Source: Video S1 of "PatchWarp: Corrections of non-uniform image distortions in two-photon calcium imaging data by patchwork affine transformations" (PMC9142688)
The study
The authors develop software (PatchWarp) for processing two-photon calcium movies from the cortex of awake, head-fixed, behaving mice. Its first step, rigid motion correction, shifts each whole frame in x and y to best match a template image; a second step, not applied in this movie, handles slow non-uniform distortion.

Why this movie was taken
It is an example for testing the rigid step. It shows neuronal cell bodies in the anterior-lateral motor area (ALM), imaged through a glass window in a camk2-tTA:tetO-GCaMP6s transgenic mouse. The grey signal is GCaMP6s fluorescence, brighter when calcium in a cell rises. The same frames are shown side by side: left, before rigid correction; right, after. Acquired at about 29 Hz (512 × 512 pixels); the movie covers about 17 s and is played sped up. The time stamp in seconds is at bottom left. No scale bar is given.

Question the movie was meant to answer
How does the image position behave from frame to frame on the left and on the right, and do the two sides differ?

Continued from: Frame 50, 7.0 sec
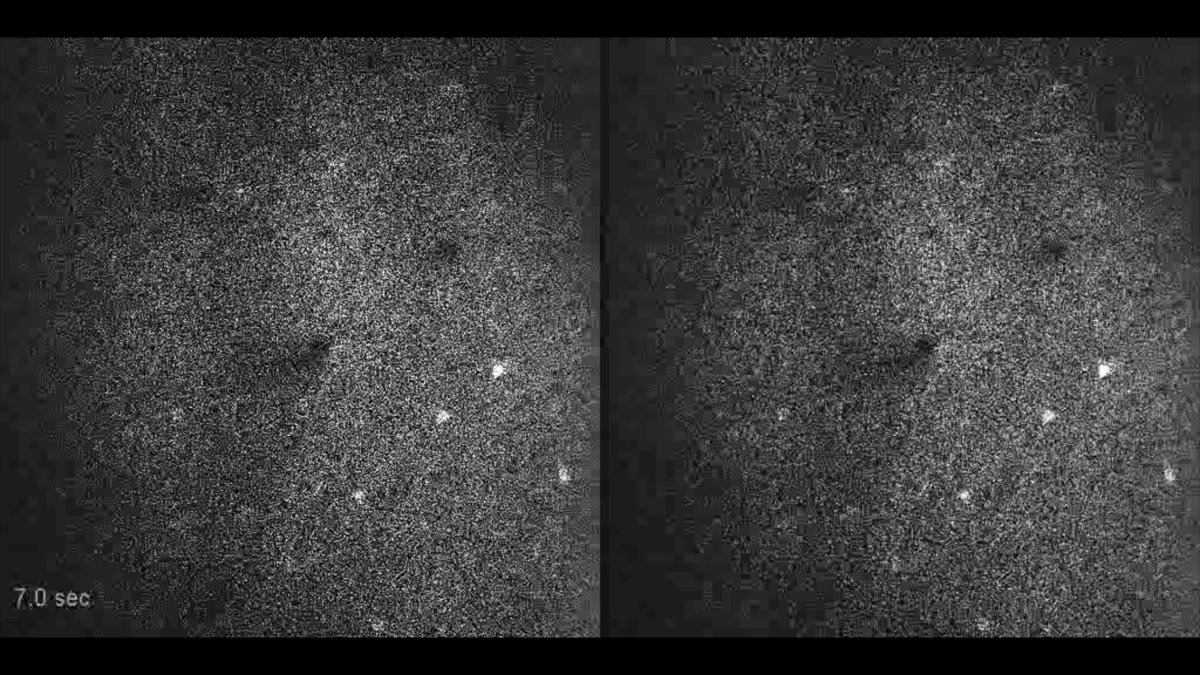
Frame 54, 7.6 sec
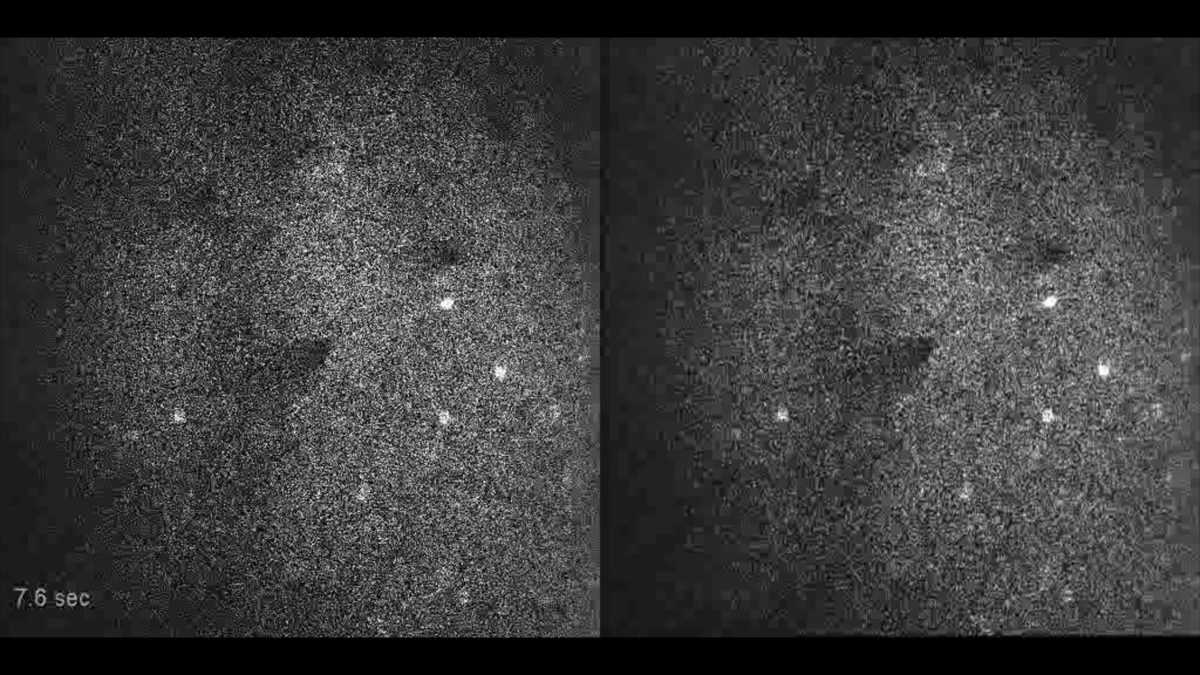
Some ALM neurons enter calcium transients as others decline, while the tissue returns to rest. The left soma, faint at 7.0 s, brightens over several steps and is clear by 7.4 s, a gradual rise that suits successive spikes loading GCaMP6s with calcium. The soma near the right margin fades over the same period and is nearly lost by 7.6 s, and the lower middle one weakens, probably through calcium clearance.

A soma just below the upper right dark patch is barely detectable at 7.3 s, bright at 7.5 s and brighter at 7.6 s. It sits exactly where a bright soma faded between about 2 and 4 s, so the same neuron has probably fired a second burst. The two brightest right-hand somata persist throughout.

On the left, the somata start this interval displaced together by nearly a third of a soma's width and are back near rest by 7.6 s, whereas the right panel holds them fixed. The onset below the upper right patch coincides with the return, but its bright neighbours do not change with it, so firing is more likely than refocusing.

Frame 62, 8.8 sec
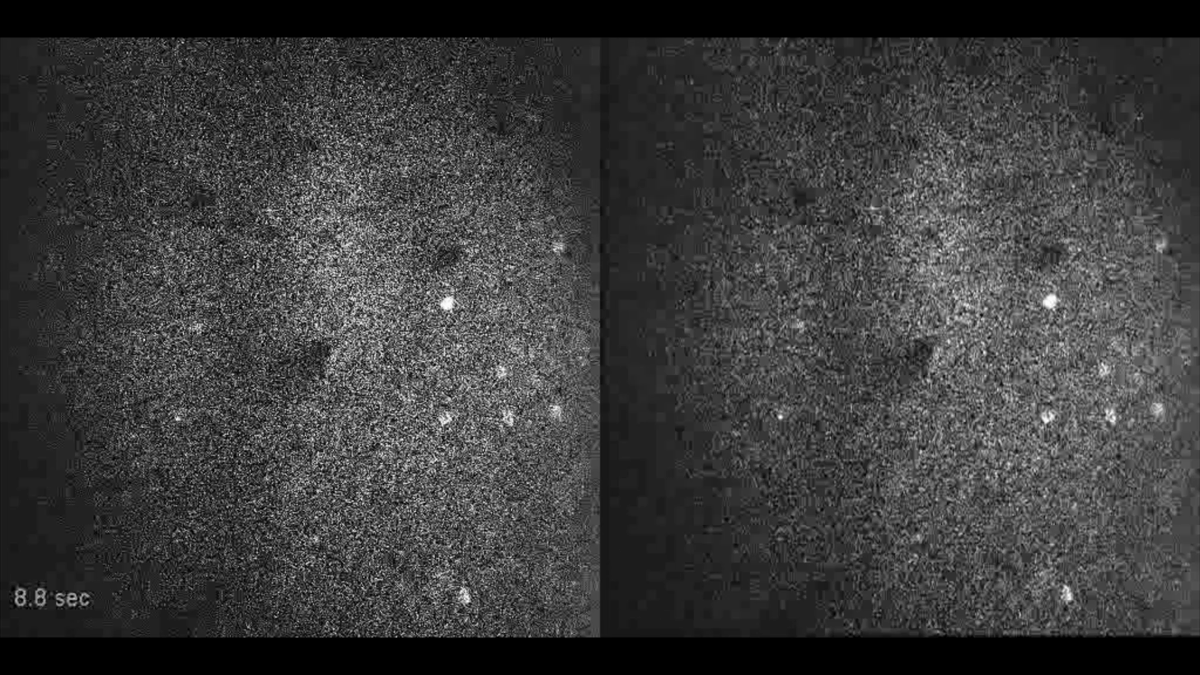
Several ALM neurons enter calcium transients together while others decline. Somata near the lower right corner, at the right margin and just inside it brighten from faint at 7.6 to 7.8 s to clear by 8.0 s, and remain visible through 8.8 s. This fast rise and sustained signal suits spike bursts read out by GCaMP6s. Shared input could align them, but that is a guess. The lower right corner soma was also active at the start of the movie, so it is probably firing again, like the soma below the upper right dark patch, which stays bright. Another soma, higher at the right margin, joins at 8.6 s.

The very bright right-hand soma dims steadily, mainly between 7.8 and 8.3 s, as calcium clearance and slow unbinding would produce. The left soma falls to about a third of its peak by 8.5 s and is beginning to recover by 8.8 s.

The tissue is at rest: on the left the somata shift by only a few per cent of their width, leaving rigid correction little to remove. The turnover therefore happens without any visible movement.

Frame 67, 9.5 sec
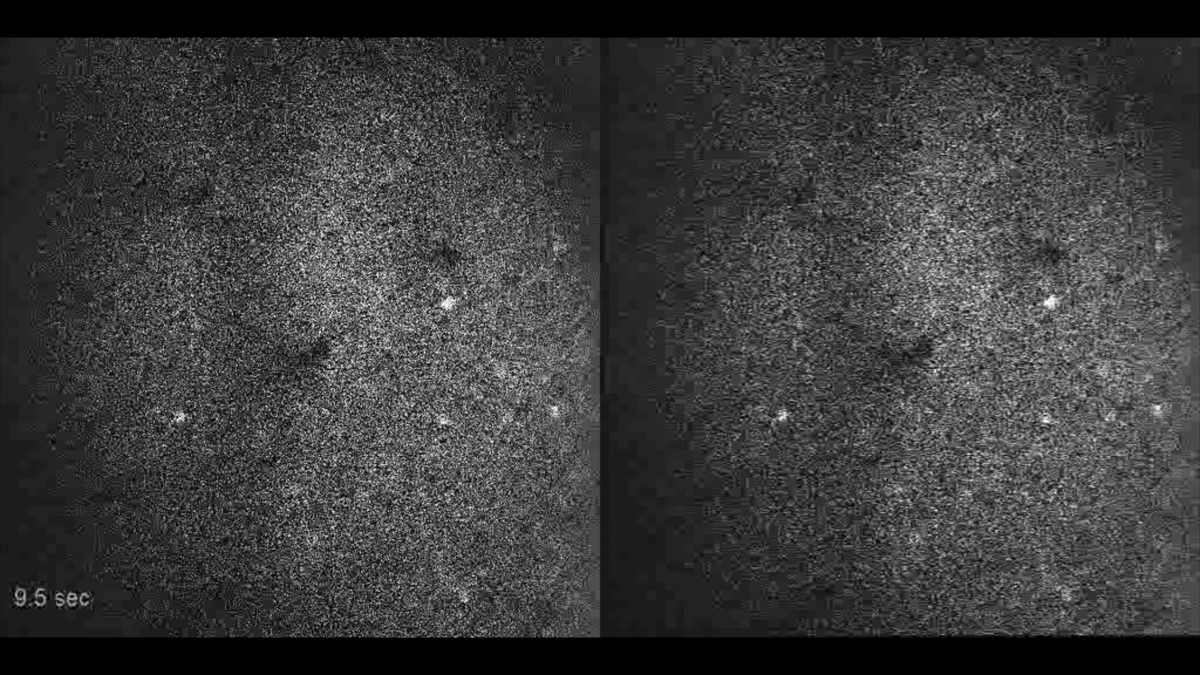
The ALM neurons that brightened together around 8.0 s are mostly losing their signal. The soma near the lower right corner stays clear to about 9.0 s, then fades by 9.5 s. The one just inside the right margin declines more slowly over the same period, while one at the margin remains visible. This staggered decline suits spiking that has stopped, with calcium clearing and GCaMP6s slowly releasing it.

The left soma does the opposite: it brightens again by 9.1 s to nearly its earlier peak and stays bright to 9.5 s. A second spike burst that reloads its sensor is the most likely cause, because its neighbours and the surrounding texture do not change with it. The soma higher at the right margin that lit at 8.6 s peaks around 9.0 s and then starts its own slow decline.

The soma below the upper right dark patch stays bright, with slight dimming at the end. The tissue remains at rest in both panels, so rigid correction has little to remove and these changes can be read as calcium.

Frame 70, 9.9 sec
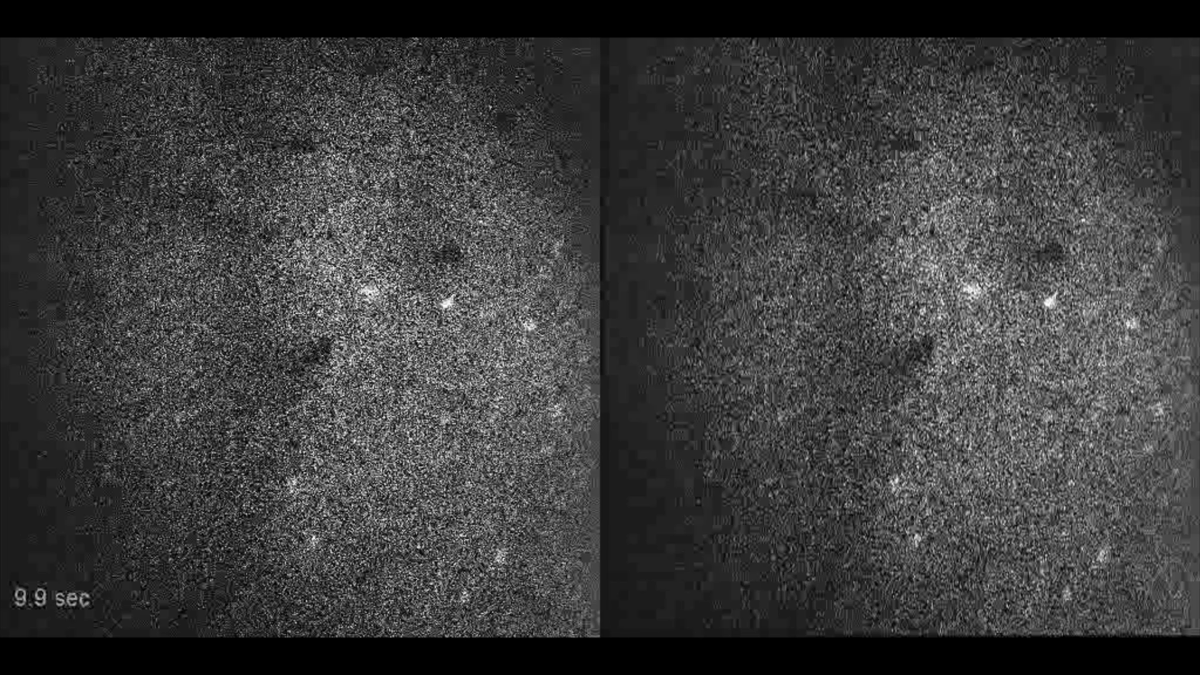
A new set of ALM neurons begins calcium transients while older ones decline, with the tissue at rest. A lower right soma is visible from 9.8 s. At 9.9 s one soma in the upper middle goes from a trace to bright, and another lights up toward the right margin. Fainter ones are lit in the lower middle. Their onsets spread over two or three tenths of a second, and all four persist into the last frame of the interval, which suits spike bursts loading GCaMP6s.

The left soma, bright at 9.5 s, drops to roughly half over the next 0.4 s as its second transient ends. That is on the fast side for GCaMP6s, but frame-to-frame noise in this dim area is large. The soma below the upper right dark patch stays bright and is slowly dimming, with no sign of an abrupt loss.

The somata on the left hold their places to within a few per cent of a soma's width, so rigid correction has almost nothing to do, and both panels share the turnover.

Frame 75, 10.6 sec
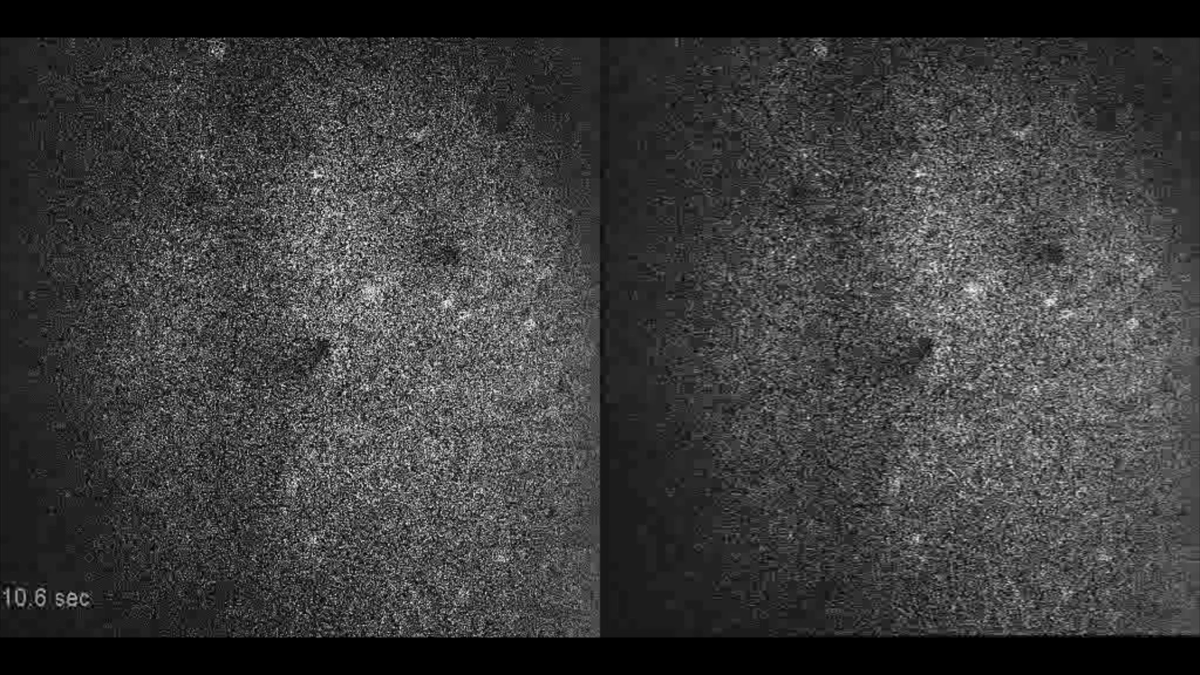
ALM activity continues as scattered single-cell transients, with the tissue still. The upper middle soma that lit at 9.9 s stays bright, while a fainter one in the lower middle fades by about 10.3 s and the lower right one becomes faint only by 10.6 s. Their different timing suits each cell clearing its own calcium. The soma below the upper right dark patch continues its slow decline.

New cells keep joining. One high above that patch lights up at 10.1 s and a small one just beside the soma below the patch by 10.3 s. Around 10.5 to 10.6 s, one soma switches on at the top edge, one to the right of the upper right patch and a weaker one in the upper middle. Spike onset suits all of these, because each rises within one to three frames and stays lit, while cells next to them do not change.

The somata on the left hold their places to within a few per cent of a soma's width, so rigid correction has little to remove.

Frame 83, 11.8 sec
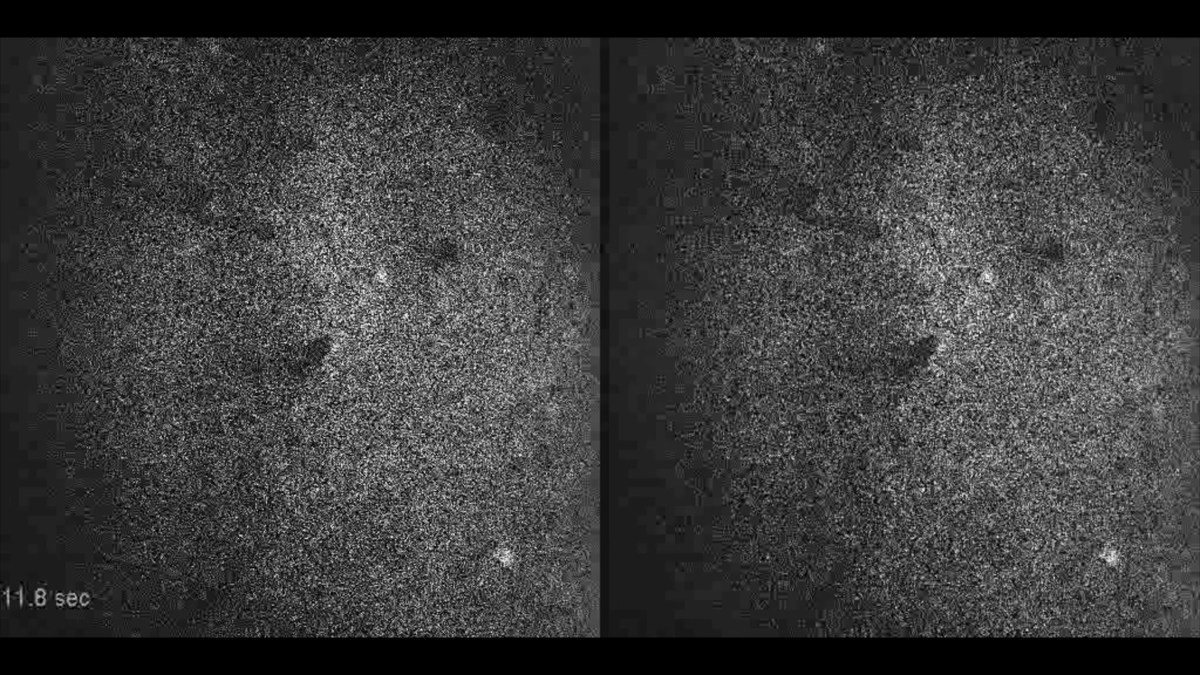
ALM becomes quieter as long calcium transients finish together. The long-bright soma below the upper right dark patch has been dimming since about 9.5 s and reaches baseline around 11.4 s, and the upper middle soma weakens after 11.0 s. The slow slope of the first is what calcium clearance and GCaMP6s unbinding give. The dark structures and background texture are unchanged, so lost focus is unlikely.

A few cells still start to fire. A soma beside the lower right one appears by 11.2 s and fades over about half a second, a short transient. The lower right soma, active at 9.8 s, brightens again from 11.5 s and is bright by 11.6 s, probably a second burst. A soma in the upper middle lights at 11.6 s, more than a soma's width from the earlier one even on the right, so it is a different neuron. A fine bright line ending at the central dark patch around 11.3 s may be an active neurite.

The tissue jerks near the end: on the left all the somata shift by about a third of a soma's width at 11.6 to 11.8 s, while on the right they hold place.

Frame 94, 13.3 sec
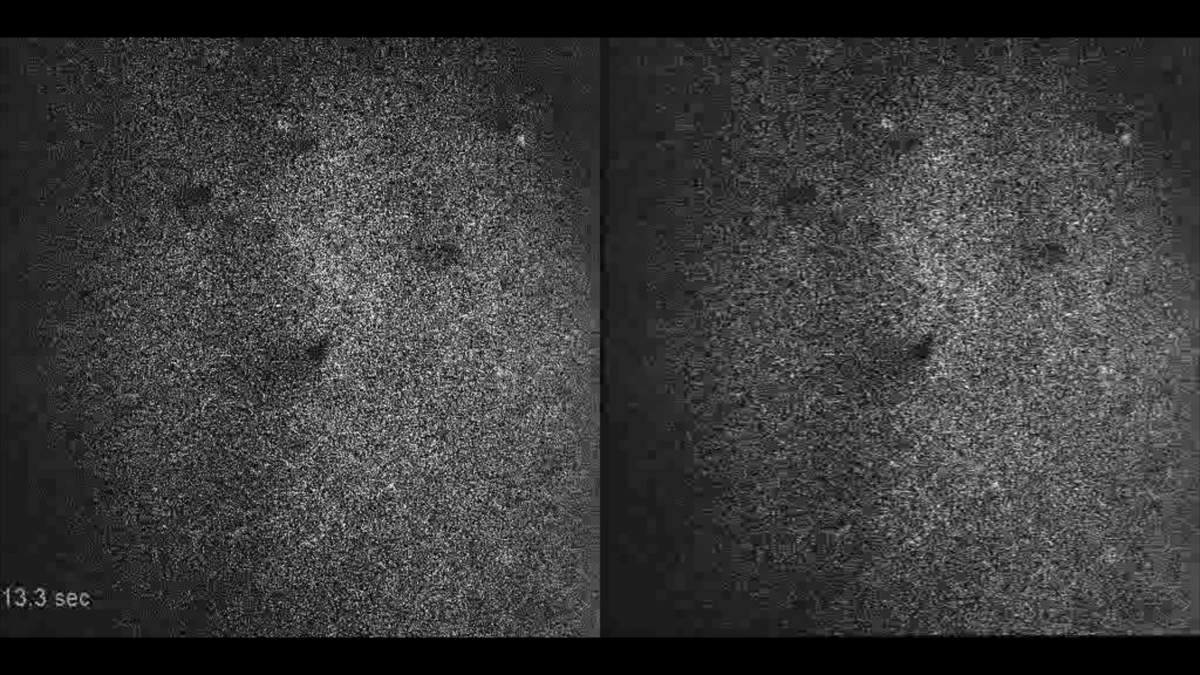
ALM stays sparse, with the few transients of 11.8 s ending one by one. The lower right soma fades stepwise from bright at 11.8 s to about a third by 12.8 s, a course that suits spiking that has stopped, with calcium clearing and GCaMP6s releasing it. The weaker upper middle soma sinks toward the haze by about 12.1 s. To the left of the central dark patch a dim soma appears at 12.1 s and lingers, flickering with noise, to about 12.9 s.

Two neurons start new transients. Near the upper right corner, a small bright profile beside a dark patch appears in a single step at 12.8 s and eases only slowly by 13.3 s, the fast rise and slow fall of a spike burst. A soma high in the upper middle lights at 13.1 s and is clear by 13.3 s.

On the left, the somata return from their earlier displacement by 11.9 s, shift together again by about a quarter of a soma's width at 12.4 to 12.6 s, and then settle. The right panel removes this, and the transients look the same in both.

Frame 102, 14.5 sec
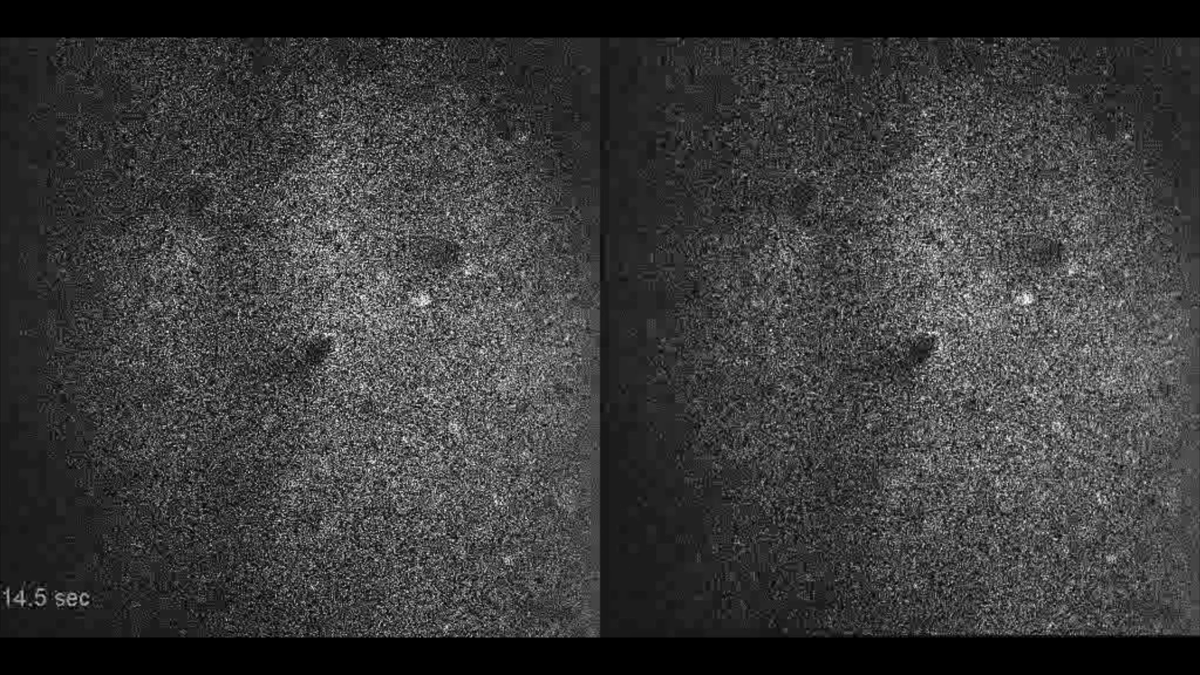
One ALM neuron fires what is probably a strong spike burst in an otherwise quiet field. The soma below the upper right dark patch starts to rise at about 13.5 s, is bright by 13.8 s and dims only modestly by 14.5 s. This fast rise and slow decline suits calcium entry followed by GCaMP6s unbinding. It lies about two soma widths from the long-bright cell that faded by 11.4 s, so it is a different neuron rather than the same one returning. A weaker profile beside the patch appears at 13.9 s and persists.

The soma high in the upper middle and the one near the upper right corner fade, the latter over about a second, as clearance would produce. By about 14.4 to 14.5 s, faint somata emerge in the lower right, probably weak transients beginning; one of them is the cell that fired at 11.6 s.

The tissue is nearly at rest: persistent structures shift by less than a tenth of a soma's width, leaving rigid correction little to remove.

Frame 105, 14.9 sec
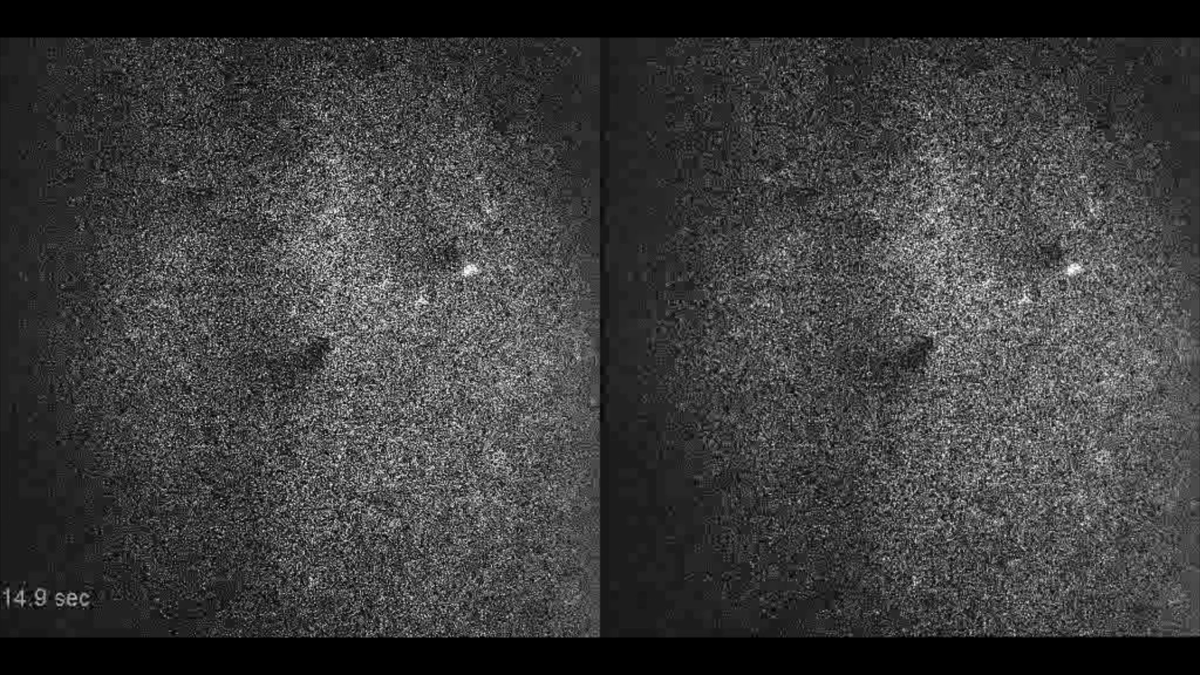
One ALM neuron starts a spike burst while its neighbour's transient decays. The weak profile beside the upper right dark patch, present since 13.9 s, is only a little clearer at 14.7 s, then very bright at 14.8 s and still bright at 14.9 s. Because this cell was already visible and nothing around it changes, calcium loading its GCaMP6s on top of an earlier, smaller rise is the likely cause.

The soma below the patch continues an even decline and is at about half of its 13.8 s peak by 14.9 s, as expected when calcium clears and the sensor slowly releases it. The faint lower right somata mostly weaken by 14.9 s, and a different one emerges above them. Faint somata also light in the lower middle and at the upper left at about 14.8 s, so activity is scattered across the field rather than confined to one corner.

The tissue is at rest, with the somata on the left holding place as steadily as those on the right, so rigid correction has nothing to add here and the brightness changes can be read as calcium.

